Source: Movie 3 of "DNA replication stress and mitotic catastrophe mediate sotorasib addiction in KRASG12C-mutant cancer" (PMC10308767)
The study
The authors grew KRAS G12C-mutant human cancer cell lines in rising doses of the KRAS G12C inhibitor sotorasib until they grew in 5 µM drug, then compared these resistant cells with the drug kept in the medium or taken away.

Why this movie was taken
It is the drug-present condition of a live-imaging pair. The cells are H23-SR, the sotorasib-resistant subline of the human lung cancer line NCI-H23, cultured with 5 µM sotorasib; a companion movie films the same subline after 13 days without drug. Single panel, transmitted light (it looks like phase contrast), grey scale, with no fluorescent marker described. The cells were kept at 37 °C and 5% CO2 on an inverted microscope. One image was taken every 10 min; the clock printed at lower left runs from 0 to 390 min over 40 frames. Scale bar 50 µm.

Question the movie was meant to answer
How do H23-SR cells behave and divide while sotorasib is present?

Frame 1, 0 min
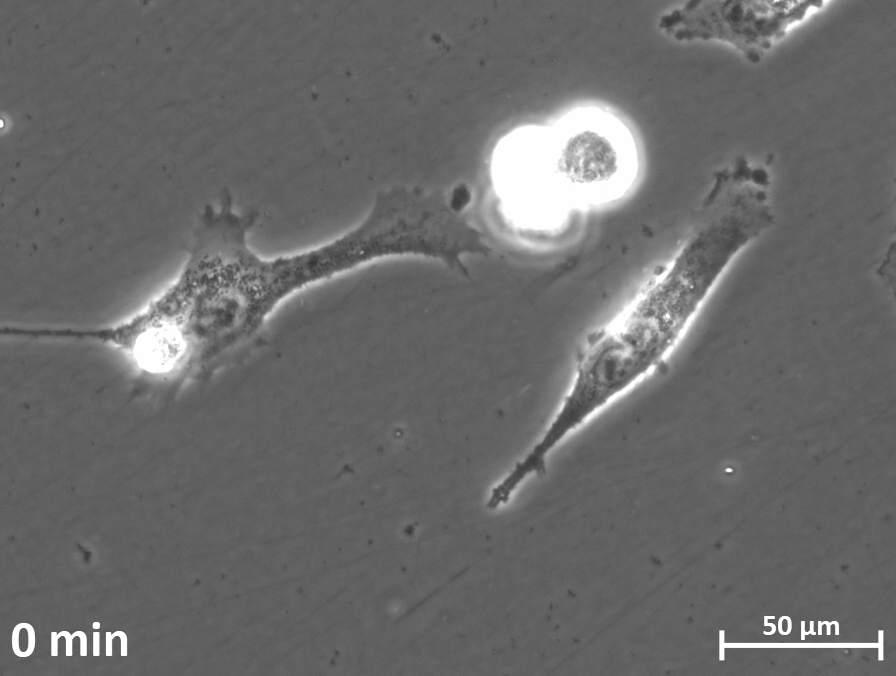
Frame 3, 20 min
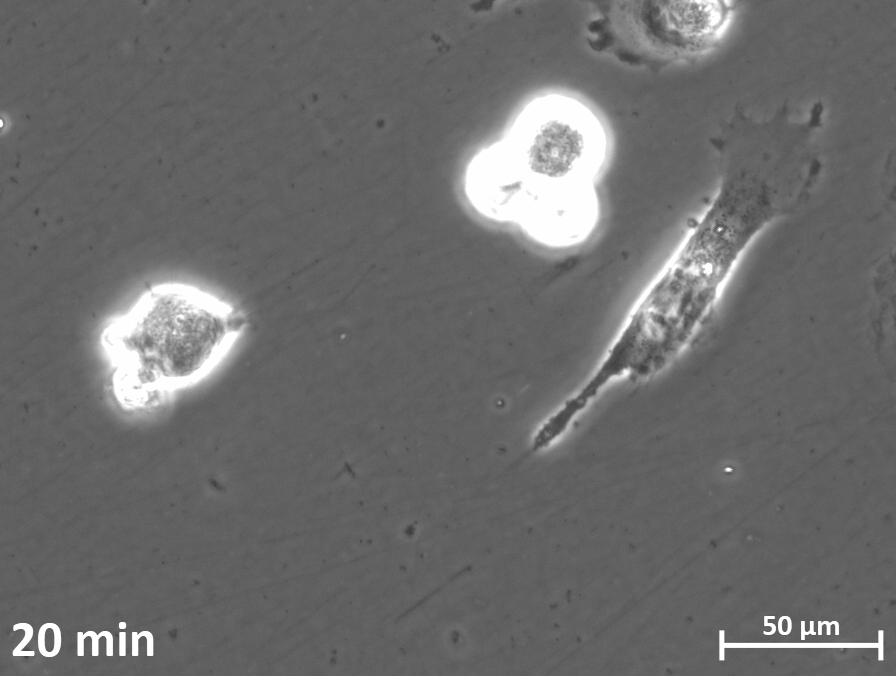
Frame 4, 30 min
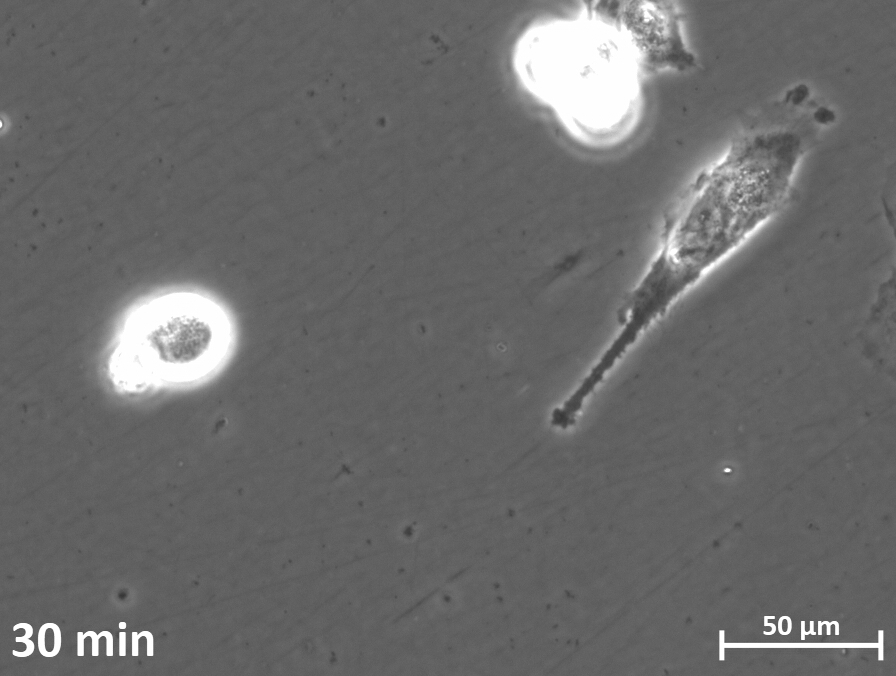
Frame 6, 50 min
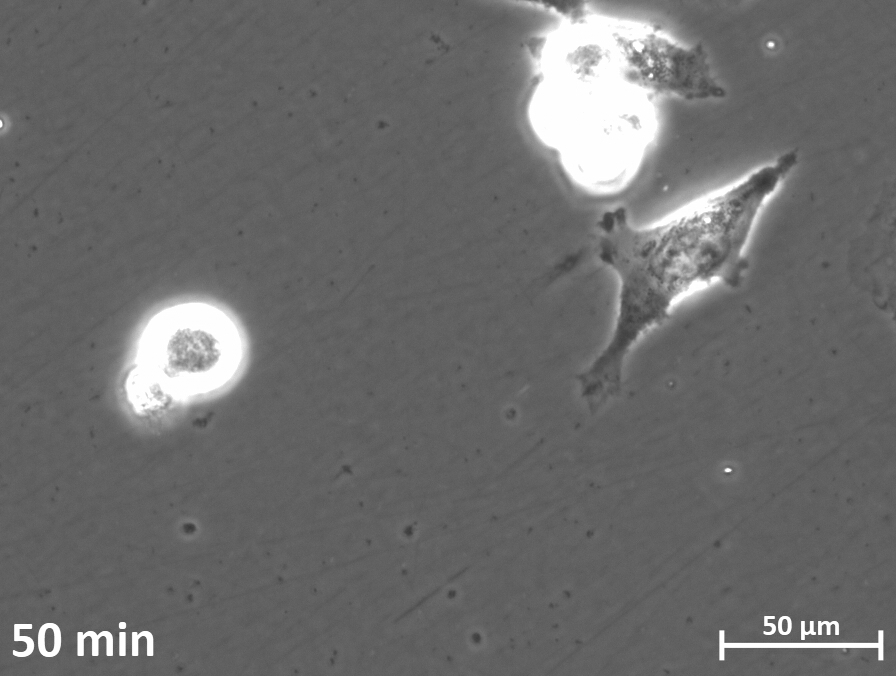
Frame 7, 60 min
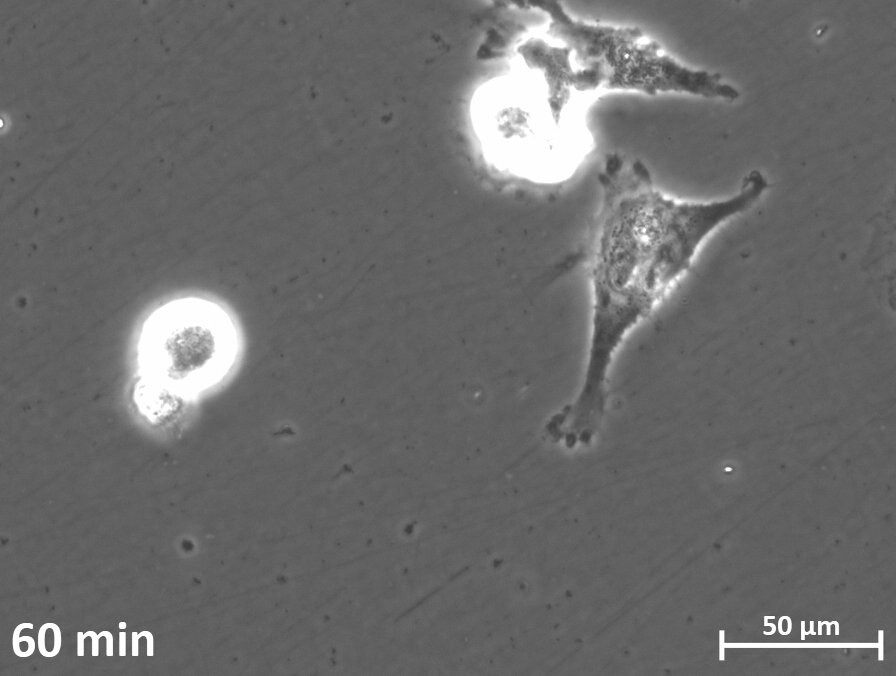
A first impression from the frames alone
Both filmed divisions run roughly across the last interphase axis. Seen: the fan-bearing cell is stretched nearly side to side at 0-10 min, but its daughters separate nearly at right angles to that at 160-180 min. The spindle cell's last elongated shape at 70 min is steep, yet it elongates almost horizontally at 180 min. By eye, both axes are off by well over 45 degrees. Known: in many adherent cells, retraction fibres and interphase shape guide the spindle so that division follows the old long axis. Inference: these resistant cells may lose that cue because rounding is very complete, retraction fibres are sparse and the hold is long, or the round cell may roll before anaphase. Neither this geometry nor its comparison with the drug-free condition appears in the notes. With n=2 it could be chance.

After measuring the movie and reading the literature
Two cancer cells divide off their old axis
Two of two drug-resistant lung cancer cells divided at a large angle to their earlier stretched shape, but one may have turned while round and the other seems to have divided tilted and then swung partly back, so the movie does not show that they lost their direction cue.

A decisive test is missing: no spindle or adhesion label and no parental cells were filmed, and only two cells are followed from interphase through division here. So loss of an orienting cue cannot be shown from this movie.

An adherent cell usually remembers its stretched shape when it rounds up and divides along that old axis. Both cells (2 of 2) broke this rule by more than 45 degrees, but only one was roughly across. The cell carrying the refractile body lay at about 17 degrees and split at 106-114 degrees, an offset of 83-89 degrees. The spindle-shaped cell's offset is 75 degrees against the frame the reader chose, but 56-57 degrees against its steady earlier axis or its last rounding shape. Within 20-30 min its daughters had swung to within 26 degrees of that shape. A fixed speck shows no drift.

Two things stop this being read as a lost cue. On the first cell, the body swung about 130 degrees round the cell centre between 150 and 160 min, which suggests the cell turned as it divided. In the second, one daughter shows a dark core while the other is saturated, as expected for a tilted division, and a projected angle is then unreliable. Each sign is from one cell. I tested the marker on a control: a MIA-SR cell without drug carried a similar body that was steady at 104-110 degrees while round, but then moved to the side of a daughter although the first division axis was only 2 degrees off. A body can thus be displaced without such an offset, and turning stays an inference.

Chance also fits. Random axes give two offsets of at least 56 degrees in 14% of draws. In the companion movies 1 of 4 divisions is comparable (21, 2, 67 and 23 degrees, some rough); all six average 43 degrees, as random axes would. The 67-degree case is a different line without drug.

The source paper does not discuss division axis in the passages read or in Figs 2 and 4; the Fig. S5 picture could not be opened. Fig. 2A shows a fainter p-ERK band in H23-SR on drug than in parental cells, which speaks against a Ras-ERK cause. Nearest is the report that oncogenic Ras severs retraction fibres and tilts divisions in MCF10A cells; a subset of HeLa cells also misses the interphase axis. What is left as new is two unlabelled offsets in a resistant line: a small, confounded example of a known kind.

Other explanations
1. Chance / ordinary variation (about 0.33 alone): p=0.14-0.25 for two random axes; six divisions average 43 deg; a subset of HeLa cells also misses the interphase axis. Against: none of the tests excludes it.
2. Real loss of the retraction-fibre cue, e.g. by the Ras-ERK contractility route (about 0.12): for, both cells round fully, no clear fibre array at tight display range, B's unequal respreading resembles the published phenotype. Against, phase contrast beside a saturated halo cannot show that fibres are absent; in Fig. 2A the H23-SR p-ERK band on drug (day 0) is fainter than in parental cells (by eye), the wrong direction for a Ras-ERK cause; no spindle label.
3. Wrong reference axis: tested. Using the last rounding shape lowers B from 75 to 57 deg; A's core stays at 19 deg. Does not remove the offset.
4. Drag or weight of the body on A (about 0.08): cannot be separated from turning; B carries no comparable body.
5. Drift, splicing or segmentation artefact (<0.02): excluded by the fixed speck, frame differences and threshold sweep.

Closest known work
Nearest: PMC7614879 (opened), oncogenic HRas-V12 through ERK and contractility severs retraction fibres, tilts spindles >30 deg and makes daughters respread unequally and leave the mother's footprint. Same: tilted, off-footprint division. Differs: MCF10A, induced HRas, tubulin label, mainly angle to the substrate. Left as new: only two unlabelled offsets in a KRAS G12C inhibitor-resistant line.
PMC12193269 (opened): most HeLa cells follow the interphase axis, a subset does not; the last prometaphase axis predicts better; FAK-null cells that round completely lose orientation.
PMC7521479 (opened): rounded HeLa spindles normally rotate toward the old long axis by DNA/LGN patterning.
PMC7063569 (opened): Ras-ERK enhances rounding; passages found did not address the in-plane axis.
PMC4910015 (abstract only): interphase adhesion geometry sets the spindle axis via caveolin-1.
Searches on KRAS-inhibitor-resistant or H23 cells and division axis found no such report.

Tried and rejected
Using the last anisotropic shape as reference: reduces B, not A. Drift and repeats: neither explains it. First speck search used a wrong position; redone in a check. Retraction fibres at tight display range: uninformative because of dish scratches and halo saturation. Body as a rigid marker of cell rotation: weakened by the MIA-SR control, where a body moved without an offset of the first division axis; my turning estimate was lowered from 0.65 to 0.45. Segmentation failed for the first MIA-SR cell without drug in frames 1-4 (its frame-5 rounding axis was used), is rough for the second, and merged with neighbours for B in frames 2, 6 and 7 at low thresholds.

